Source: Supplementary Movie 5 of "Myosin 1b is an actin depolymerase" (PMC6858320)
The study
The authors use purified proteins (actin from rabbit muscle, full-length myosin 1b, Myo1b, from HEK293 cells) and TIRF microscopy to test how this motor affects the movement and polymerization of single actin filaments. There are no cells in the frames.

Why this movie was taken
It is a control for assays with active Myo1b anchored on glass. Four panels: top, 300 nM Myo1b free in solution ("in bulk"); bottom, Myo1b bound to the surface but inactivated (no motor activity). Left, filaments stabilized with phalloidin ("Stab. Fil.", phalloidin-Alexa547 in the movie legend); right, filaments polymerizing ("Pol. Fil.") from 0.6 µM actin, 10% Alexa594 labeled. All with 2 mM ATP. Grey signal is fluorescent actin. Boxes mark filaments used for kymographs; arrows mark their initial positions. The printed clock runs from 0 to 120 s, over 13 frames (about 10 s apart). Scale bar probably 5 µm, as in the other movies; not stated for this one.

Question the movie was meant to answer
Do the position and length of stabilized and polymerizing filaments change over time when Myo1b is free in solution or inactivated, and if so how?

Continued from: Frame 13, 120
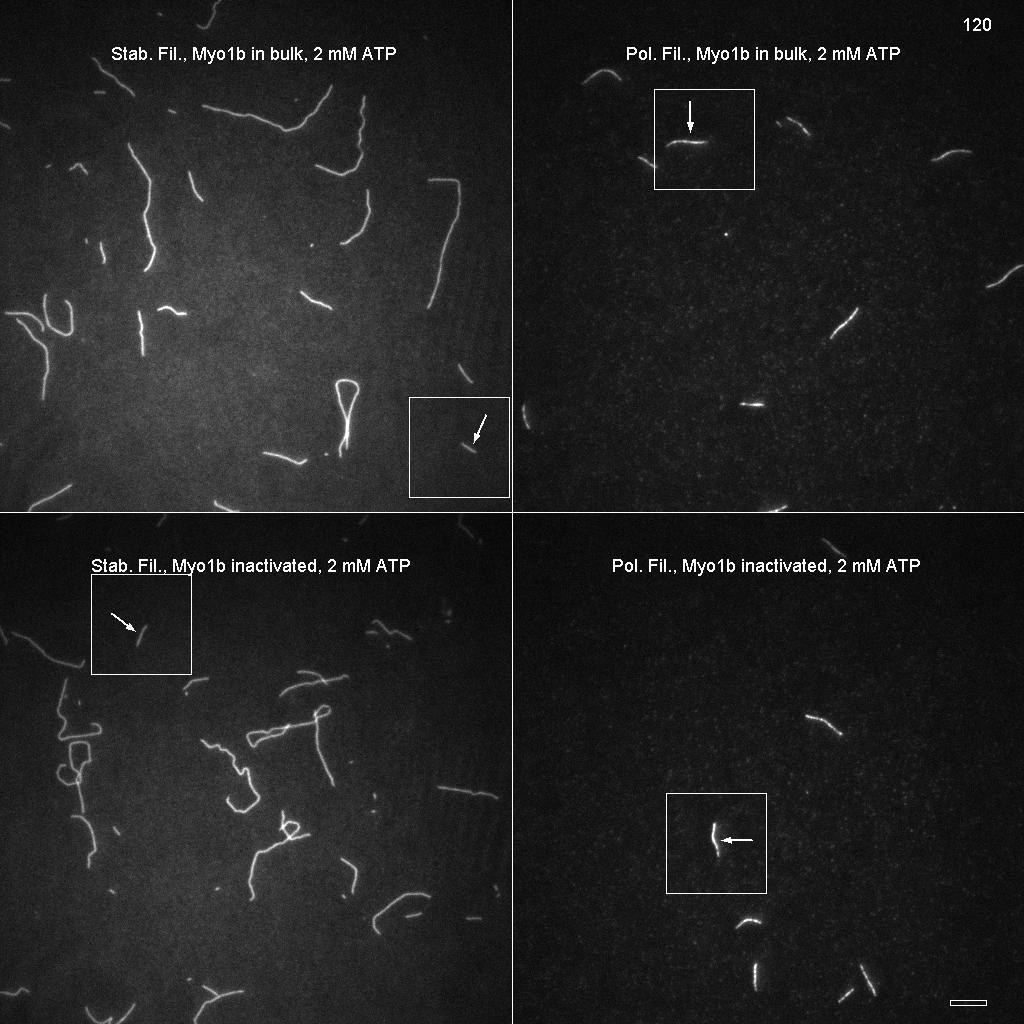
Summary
Purified actin filaments grow mainly by adding ATP-actin at their barbed ends, while phalloidin prevents subunit exchange. For Myo1b to slide a filament, it must be anchored and able to use ATP; free motor lacks the anchor and inactivated motor the work. From clock 0 to 120, nearly all stabilized filaments keep their length and path. The exception is a looped one with inactivated Myo1b, whose tail first shows at 20, lengthens until 60 and then stays still, probably as a free segment settles into the TIRF layer.

Polymerizing filaments grow slowly, too little to measure reliably in 10 s but clear by 120. If the bar is 5 µm, the boxed filament in bulk grows from about 4.0 to 5.1 µm and the one with inactivated Myo1b from about 3.1 to 4.5 µm, each mostly at one end, probably the barbed end. Several filaments bend reversibly or wander, as expected from thermal motion on loose attachments.

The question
Stabilized filaments hold position and length in both conditions, including both boxed ones. Polymerizing filaments lengthen while the boxed ones stay put: one end advances and the other barely moves. The gain over 120 s is 1.1–1.4 µm for seven filaments in bulk and 1.1–1.7 µm for six with inactivated Myo1b, averaging about 1.3 µm in each, or 11 nm/s and 4 subunits/s. Comparing clock 0, 40, 80 and 120 shows this.

The movie answers the question clearly for the boxed filaments and only partly overall: the looped filament, drifting filaments and one entering filament (below) are exceptions. It has neither active anchored Myo1b nor a motor-free condition, so it cannot show what active motor changes or exclude small effects of Myo1b here. In bulk assays elsewhere, dissolved Myo1b did not change polymerization, whereas filaments sliding on anchored Myo1b grew more slowly (PMC7522023).

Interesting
1. In bulk, the end of a polymerizing filament at the field edge advances about 4.6 µm between 40 and 120, slowing at 70–100. Its mean of roughly 58 nm/s is about five times the growth rate and close to the 50 nm/s reported for filaments gliding on anchored Myo1b (PMC7522023). Axial diffusion of a loosely held filament remains possible, but motor adsorbed on the glass could pull it. Confidence in the cause is low, since its rear is out of view. Labelled Myo1b, faster imaging and a matched motor-free control would test this.

2. The looped stabilized filament gains roughly 9 µm of tail in steps. Its visible loop and far end neither shorten nor dim, while its total visible fluorescence rises by about a third, so the tail was probably out of the TIRF layer before and not unfolded from visible actin. The movie's legend also attributes it to sedimentation, and in the same paper's motor-free movie a stabilized filament extends by several micrometres too. I am confident of the extension and moderately so of settling; imaging deeper than the TIRF layer would test it.

3. The boxed stabilized filament in bulk, about 2 µm long, stays in place, whereas polymerizing filaments of similar length wander. Length alone probably does not explain their mobility; phalloidin, labelling or surface attachment may. Confidence is moderate, since few filaments are seen. Length-matched filaments with and without phalloidin, on identical surfaces, would test it.

